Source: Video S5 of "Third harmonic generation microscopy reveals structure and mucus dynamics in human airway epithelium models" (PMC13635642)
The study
The authors use label-free THG (1,300 nm excitation, 1 MHz laser), which gives signal at optical interfaces and heterogeneities, to image the epithelium and overlying mucus in air-liquid interface cultures of primary human bronchial cells (MucilAir), and to follow mucus transport by cilia.

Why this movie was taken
It is a benchmark against the common bead-tracking assay. Left (a): culture before beads. Right (b): 2 h after 1 µm fluorescent beads in PBS were put on the mucus surface. Both are maximum intensity projections of z-stacks (2 µm steps), shown in grey; whether bead fluorescence and THG are merged in (b) is not stated. Magenta circles and coloured lines are tracking overlays, not signal. Each panel has its own clock: (a) 0.0 to 15.9 min, (b) 0.0 to 31.4 min, so on-screen speeds are not directly comparable. Scale bar length is not stated for this video. Cultures were kept at 37°C.

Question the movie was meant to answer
How do objects in the mucus move before bead application, and how do beads and mucus components move 2 h after it?

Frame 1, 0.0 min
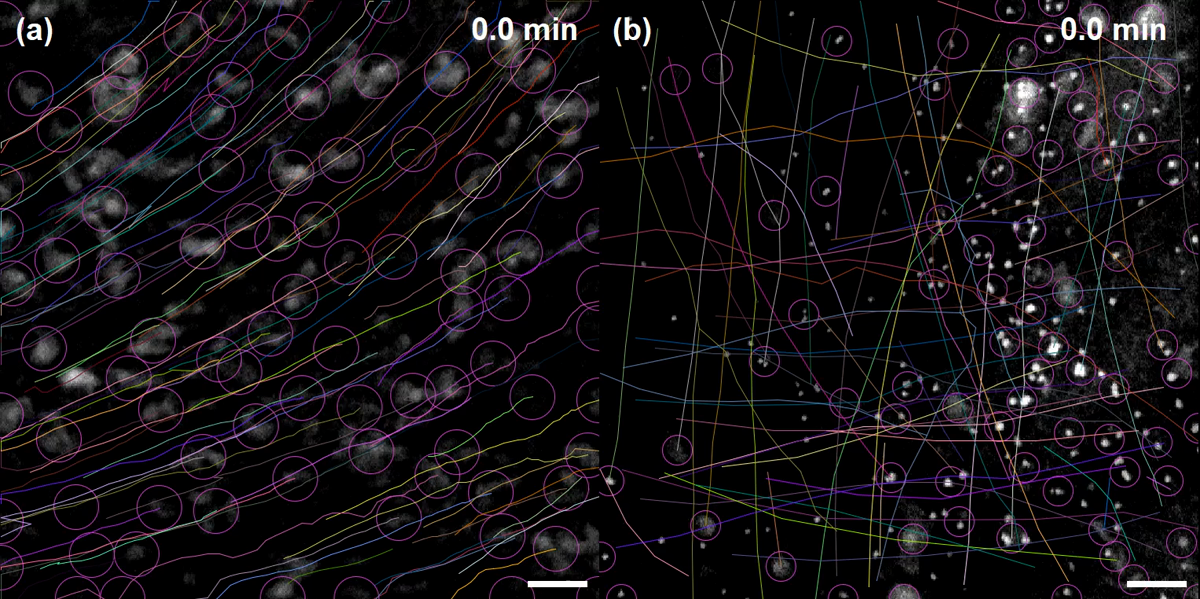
This is a human bronchial epithelium grown at an air-liquid interface, where goblet and other secretory cells supply mucins and multiciliated cells beat to move the mucus. In the airway, cilia beat in a thin periciliary liquid and their tips push the gel above, so coordinated beating carries trapped particles away. A culture has no outlet, so mucus and shed material can keep circulating. The experiment probes whether the mucus's own contents can report this transport without labels, and how they compare with added beads.

Before beads, the mucus already carries many diffuse, irregular bodies that THG picks up at their interfaces, probably shed cells, debris or mucus clumps. One frame cannot show motion, but the tracks, apparently drawn in full from the start, run nearly parallel in gentle arcs, which suggests the cilia drive one coherent stream here.

Two hours after bead application, compact bright points, probably single and clustered beads, lie among a few diffuse bodies like the earlier ones. They gather on one side, alongside a faint haze that may be mucus, so the layer looks uneven. Its tracks cross at steep angles, suggesting transport that varies in place or time, although long straight segments could also be linking errors between sparse time points.

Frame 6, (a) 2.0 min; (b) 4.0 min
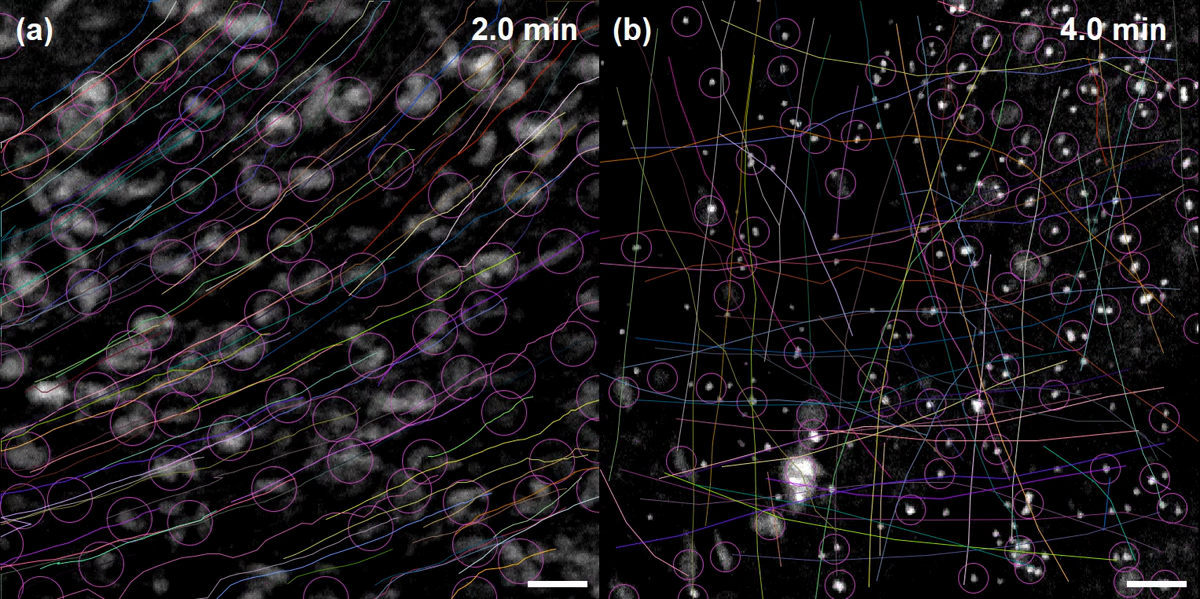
Before beads, the mucus contents travel as one stream. Neighbouring bodies shift together along the predicted arcs, by roughly half a scale bar in 2 min, and keep their spacing. This is what a gel, or particles in a shared fluid layer, would do above well-aligned ciliary beating. The same bodies brighten by about half, so they come into better view, perhaps as the mucus shifts relative to the sampled depth.

Two hours after beads, two currents overlap. The slower one, about 0.65 scale bars per minute, carries most beads and both large aggregates: one leaves across one edge, while another enters from the opposite edge with a fainter, bead-poor body just ahead. The faster one, about 1.1 scale bars per minute and heading some 30° away, carries other beads and some faint native bodies. Both kinds of cargo ride both currents, so cargo type does not choose the speed. Members of the two lie intermingled, typically within one scale bar of each other, which suggests layers at different heights rather than neighbouring ciliary patches. The side first rich in beads is now less crowded, so that unevenness was partly passing cargo.

Two currents explain part of the track crossing. Tracks running across both match no motion so far and could be later motion or linking errors.

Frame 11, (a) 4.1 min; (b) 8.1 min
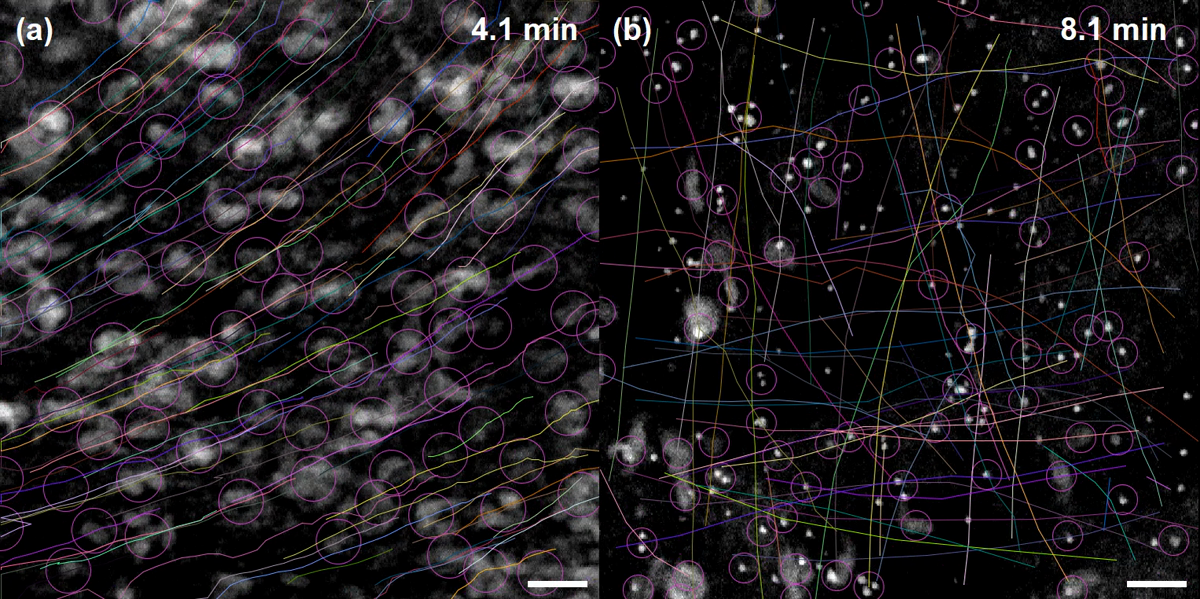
Before beads, the stream keeps its direction but begins to quicken: bodies advance about 0.6 scale bars in 2 min, most on the downstream side. The same bodies brighten by a further 40% or so, so much of the field's filling-in is existing material becoming visible. An upward shift of the sampled depth into faster mucus could give both changes, but so could stronger ciliary drive.

Two hours after beads, both overlapping currents persist and the slower one gains speed. The large bead-rich aggregate rides it for about three scale bars in 4 min. Its signal fades partway and recovers further along the same path, probably as it turns or shifts in depth rather than breaking up. A bright bead cluster further across the field covers a similar distance on a slightly different heading. A faint body in the middle crosses nearly twice as fast in the other current. A new group of faint bodies, some with beads attached or overlying, enters behind the aggregate, so native and added material still share each current.

Allowing for the two clocks, even the slower current looks at least twice as fast as the stream before beads, if the scale bars match. PBS thinning the mucus could contribute, but so could a different imaging site.

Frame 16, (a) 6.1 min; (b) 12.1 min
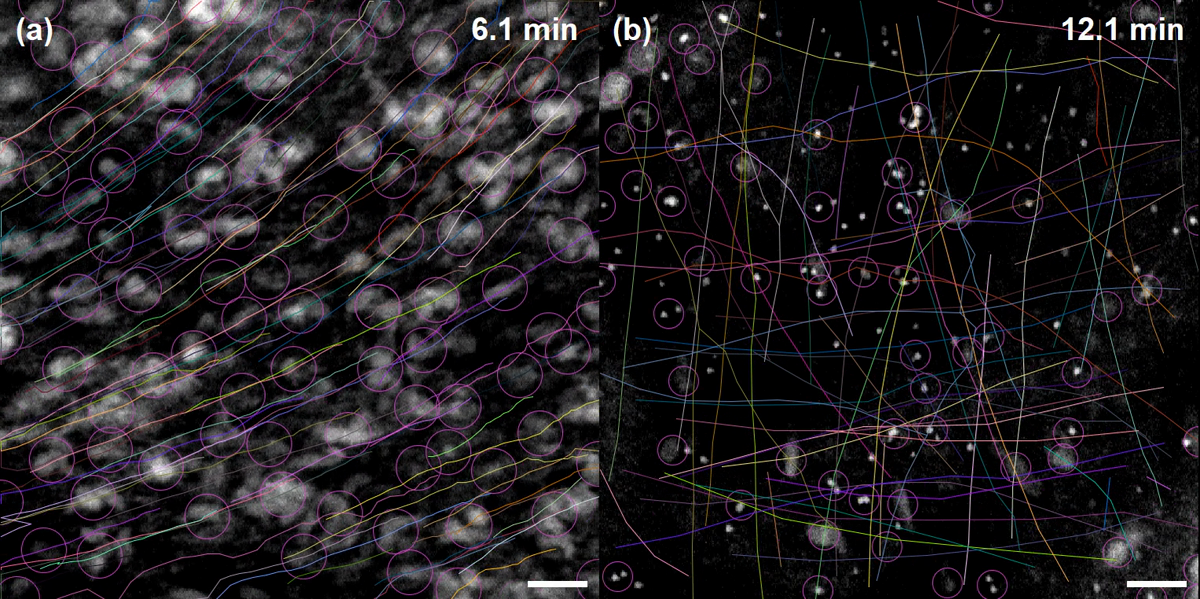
Before beads, the mucus contents still move as one sheet, now about 0.7 scale bars in 2 min, so the rise in speed is real and gradual. Downstream bodies cover up to one scale bar and upstream ones little more than half. Neighbours keep their shapes and spacing, but on one side of the field they head more steeply than on the other. The gentle turn probably reflects a gradual change in ciliary beat direction, perhaps part of a larger swirl; swirls of many sizes, matched to beat direction, are known in bronchial cultures [PMC5799192]. The brightening of individual bodies is levelling off.

Two hours after beads, both currents continue while the cargo turns over. In the slower one the bead-rich aggregate travels about four scale bars in 4 min, and an elongated bead cluster across the field matches it closely, so size hardly affects speed within a layer. Another large aggregate enters, then leaves across the side edge. In the faster one a faint native body in the middle covers roughly five scale bars, its heading about 25° away. Both still hold beads and native bodies among one another, which favours layers at different heights. If the scale bars match, they move nearly three and four times as fast as the sheet before beads.

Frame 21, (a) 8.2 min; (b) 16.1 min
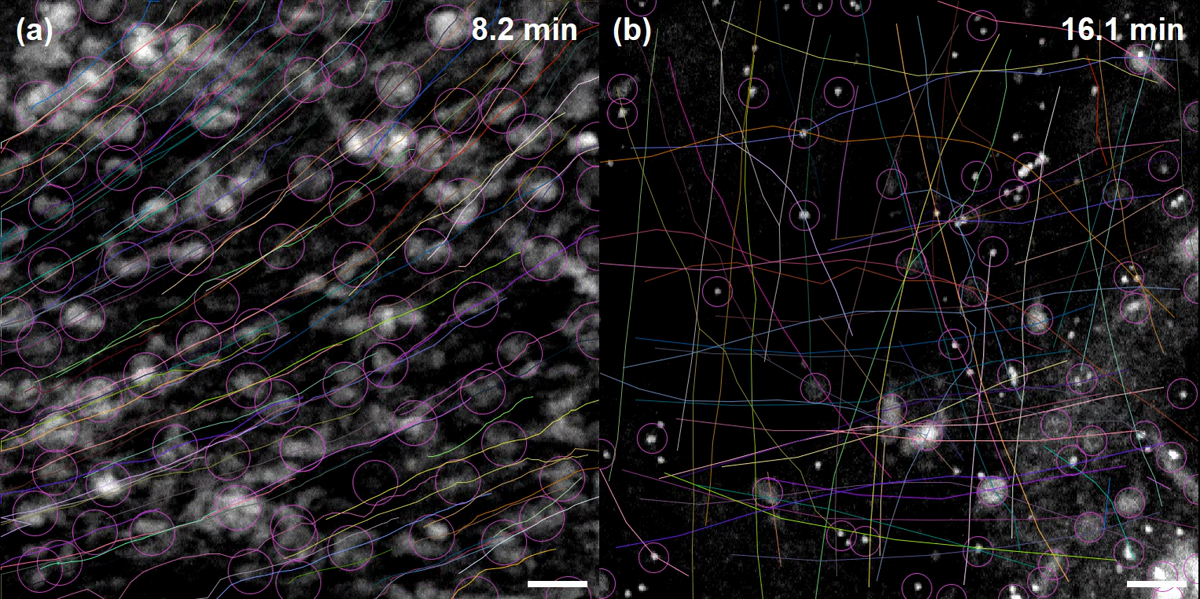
Before beads, the mucus sheet speeds up again, to about 0.9 scale bars in 2 min, with downstream bodies now covering up to 1.2 and upstream ones about 0.65. Brightness no longer rises, so the change in view has ended while the speed still climbs.

Two hours after beads, the two overlapping currents turn away from each other. The formerly faster one veers slightly and slows; it holds many of the remaining beads and an elongated native body. The other swings through intermediate headings toward a sideways course and brings in a hazy, bead-rich mass, probably mucus with trapped beads and debris. Its large aggregate travels mainly sideways, about three scale bars in 3 min, while a string-like bead cluster still moves diagonally. By now the two headings differ by roughly 100°. The mass's aggregate is closing on another aggregate in the first stream.

As the two were already intermingled, layers at different heights that respond to different forces explain this better than neighbouring ciliary patches alone, although the projection hides the depth. Mucus pulled in from elsewhere in the dish could be turning one layer, but this is a guess. Some crosswise tracks therefore match real sideways transport.

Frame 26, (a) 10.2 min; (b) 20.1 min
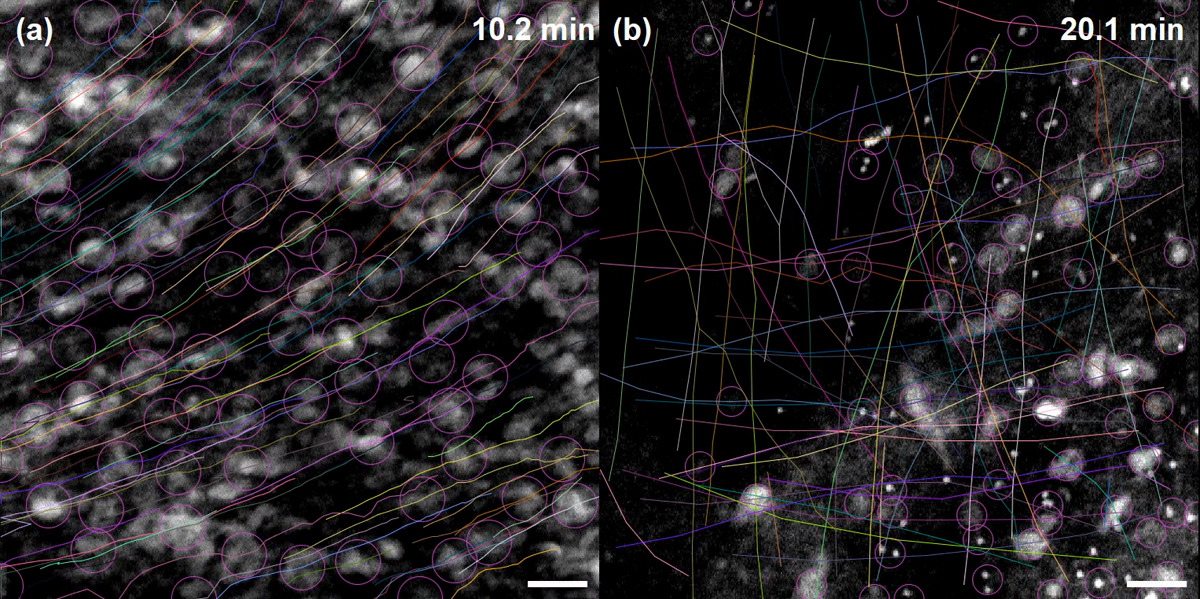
Before beads, the mucus sheet has nearly doubled its speed since the start, to about 0.95 scale bars in 2 min, so the drive or sampled layer has not stayed constant. Downstream bodies cover about 1.4 and upstream ones about 0.7, so the sheet is stretching along its path although neighbours still move together.

Two hours after beads, the sideways current dominates the field, carrying haze, beads and most native bodies. Its large aggregate travels almost straight for about four scale bars in 4 min, and the string-like bead cluster bends from its diagonal path into this direction, though more slowly. The first current persists, mostly as beads: they cross through the haze nearly at right angles, slowing to about 0.4 scale bars per minute, roughly a third of their former pace.

The two converging aggregates do not merge. The first-stream one dims, perhaps by turning or changing depth, and drifts away with its elongated neighbour, while a diffuse streak passes within about one scale bar. Crossing without collision favours loosely coupled layers at different heights. In another recording of this study, bodies at different heights moved at different speeds but in one direction; here the directions differ too.

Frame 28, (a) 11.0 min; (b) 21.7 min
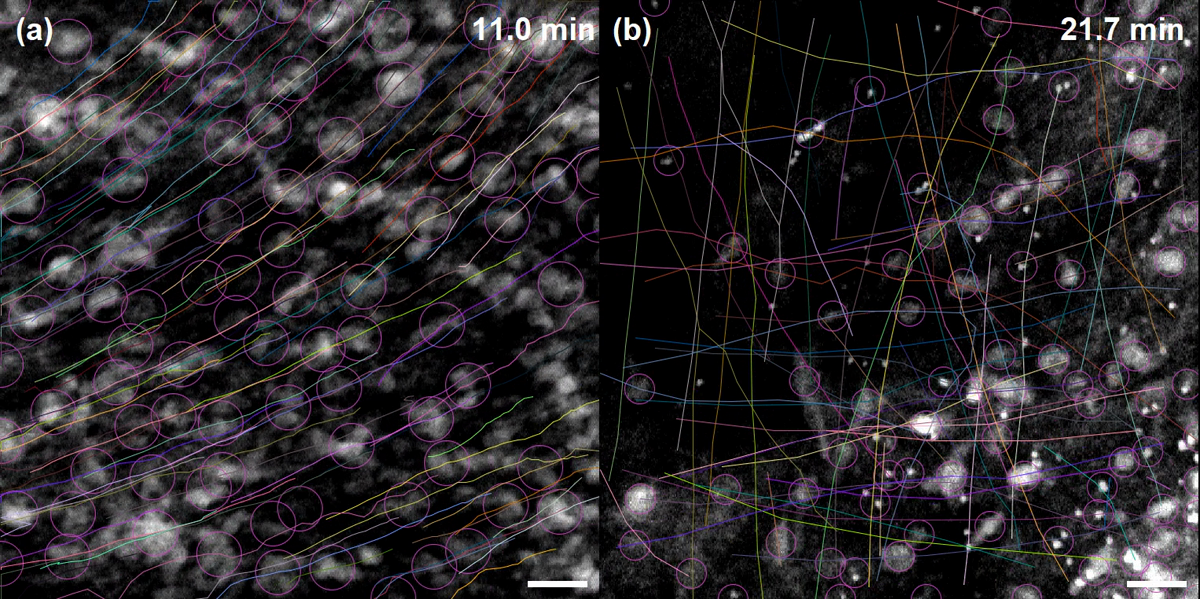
Before beads, the mucus contents keep moving as the same stretched sheet, about 0.4 scale bars in 0.8 min, faster downstream than upstream.

Two hours after beads, the sideways current strengthens its hold on the field and shows a graded speed across its width. The large aggregate and the bright bead cluster behind it each travel about two scale bars in 1.6 min, a row of native bodies further over about 1.6, and the string-like bead cluster only about one. The row keeps its order, as if held in one mucus strand. Because native bodies have intermediate speeds, position or height probably sets the pace more than the type of cargo. The gradual change fits one viscoelastic layer over unevenly driven cilia.

That layer is not the whole system. Individual beads spread through the same area still move across the sideways flow, at only about 0.3 to 0.4 scale bars in 0.8 min, with hardly a native body among them. They probably lie in a thinner or weakly driven fluid above or below the mucus.

The diffuse streak keeps pace but thins and dims, perhaps by stretching or shifting in depth. Upstream, a crowded group of beads and bright clumps is entering, so bead load still varies along the current.

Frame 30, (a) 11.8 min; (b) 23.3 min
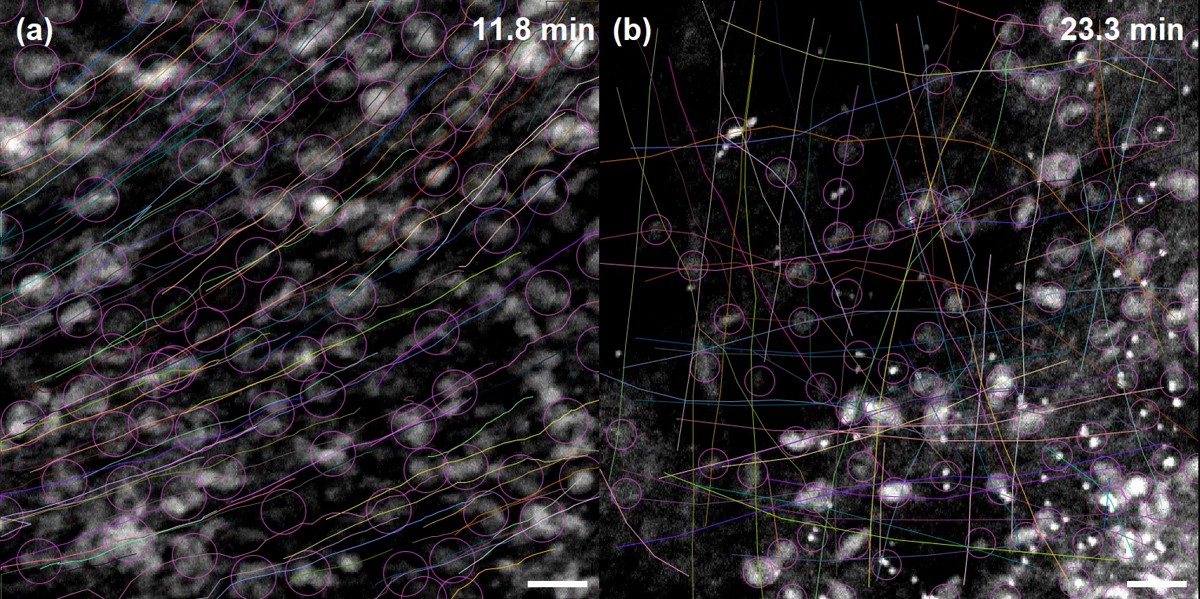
Before beads, the cilia keep carrying the mucus contents as the same sheet, just over a third of a scale bar in 0.8 min, with the downstream part still leading.

Two hours after beads, the sideways current holds its speed gradient while its cargo is replaced, and its heading swings by about 15° at every position across it. A turn shared by the whole width suggests one connected sheet being pulled round together. The large aggregate has left the field. The bead cluster behind it and several large clumps upstream each cover about two scale bars in 1.6 min, and the row of native bodies about 1.5. The string-like bead cluster covers about 1.2, slightly more than before and now almost purely sideways. As different cargo shows similar speeds in each lane, the gradient probably belongs to the local ciliary drive or layer height. The crossing beads also pick up speed, to about half a scale bar in 0.8 min, but keep their own heading.

The crowded group now enters in force, with dense clumps, beads and diffuse haze advancing together, probably a patch of mucus with trapped material. The bead cluster looks dimmer, perhaps through turning or a depth shift.

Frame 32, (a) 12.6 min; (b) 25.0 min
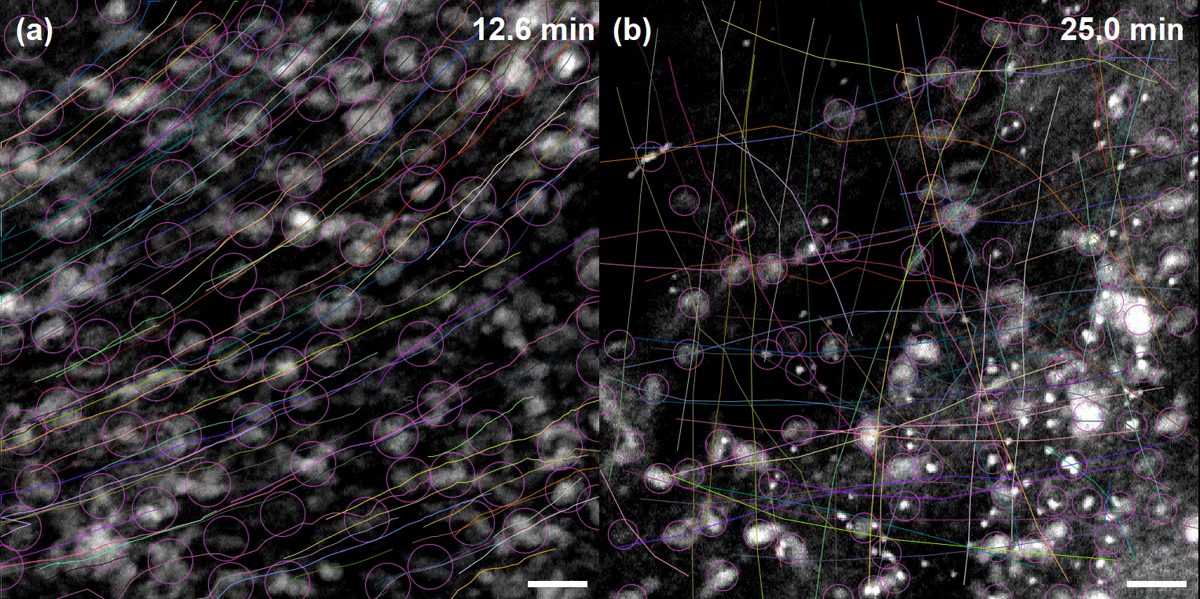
Before beads, the cilia still carry the mucus contents as one sheet, about 0.4 scale bars in 0.8 min, faster downstream.

Two hours after beads, the crowded patch now fills much of the sideways current, and transport does not slow under the extra load. Large clumps cover about 2.2 scale bars in 1.7 min, pale native bodies and small beads nearer the slow margin about 1.7 to 1.9, and the string-like bead cluster about 1.5. All lanes have therefore gained a little, the slow margin proportionally most, so the gradient is flattening. The whole current also completes a swing of about 20° from its earlier heading. This supports the idea that the fast side drags its margin through a shared viscoelastic layer, although better-driven cilia beneath the margin could do the same.

The separate crossing beads remain slow, at about 0.4 scale bars in 0.8 min, and are turning partway toward the sideways heading. The loaded layer may be starting to drag them too.

Two very bright clumps enter behind, amid many separate beads and broader haze. The haze is probably more mucus arriving with trapped material, so bead load reflects which mucus patch is passing.

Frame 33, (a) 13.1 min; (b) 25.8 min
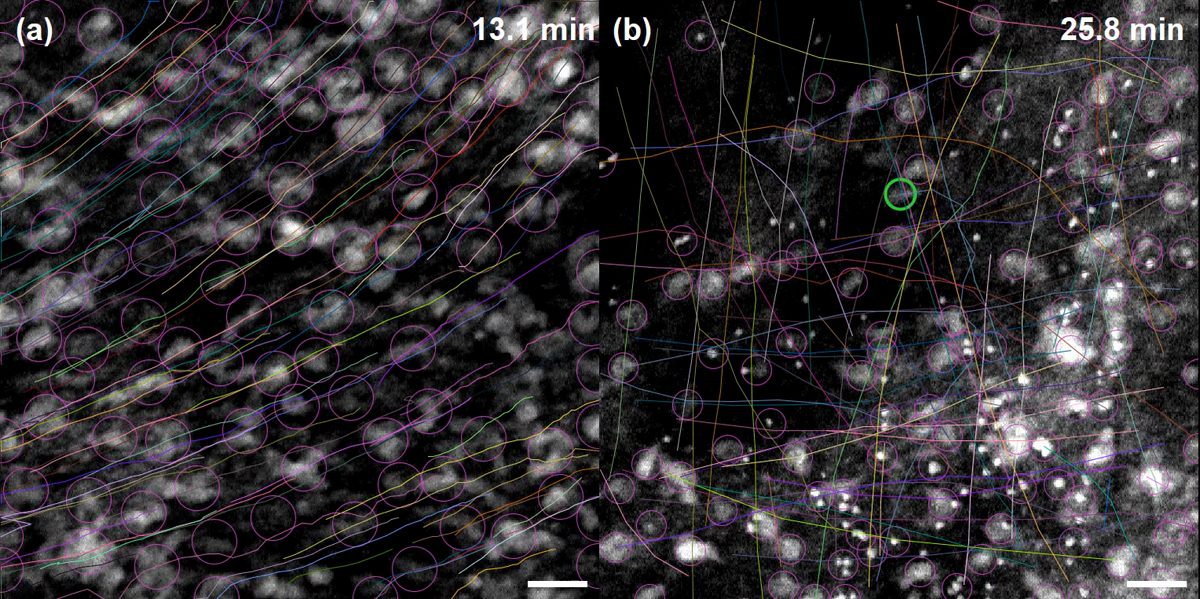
Before beads, the cilia still carry the mucus contents as one sheet, about a fifth of a scale bar in 0.4 min, the same pace as before and still quicker downstream.

Two hours after beads, the sideways current stays graded, most gently in its core. The two very bright clumps each advance about 1.2 scale bars in 0.8 min and keep their spacing, with neighbouring beads and haze coming along, while a row of native bodies nearer the slow margin covers about one. A cohesive mucus patch sheared most toward its edge would do this, as would more evenly driven cilia beneath the core.

Many single beads follow the other current, about 0.6 scale bars on a diagonal toward the slow margin, though they lie among the clumps. A faint body at the margin on a similarly diagonal path may belong with them. This current is turning to follow the sideways one, as two layers coupled only by viscous drag might.

The string-like cluster is leaving the field and can no longer be measured well. More clumps and beads enter behind, so the loaded patch is still arriving.

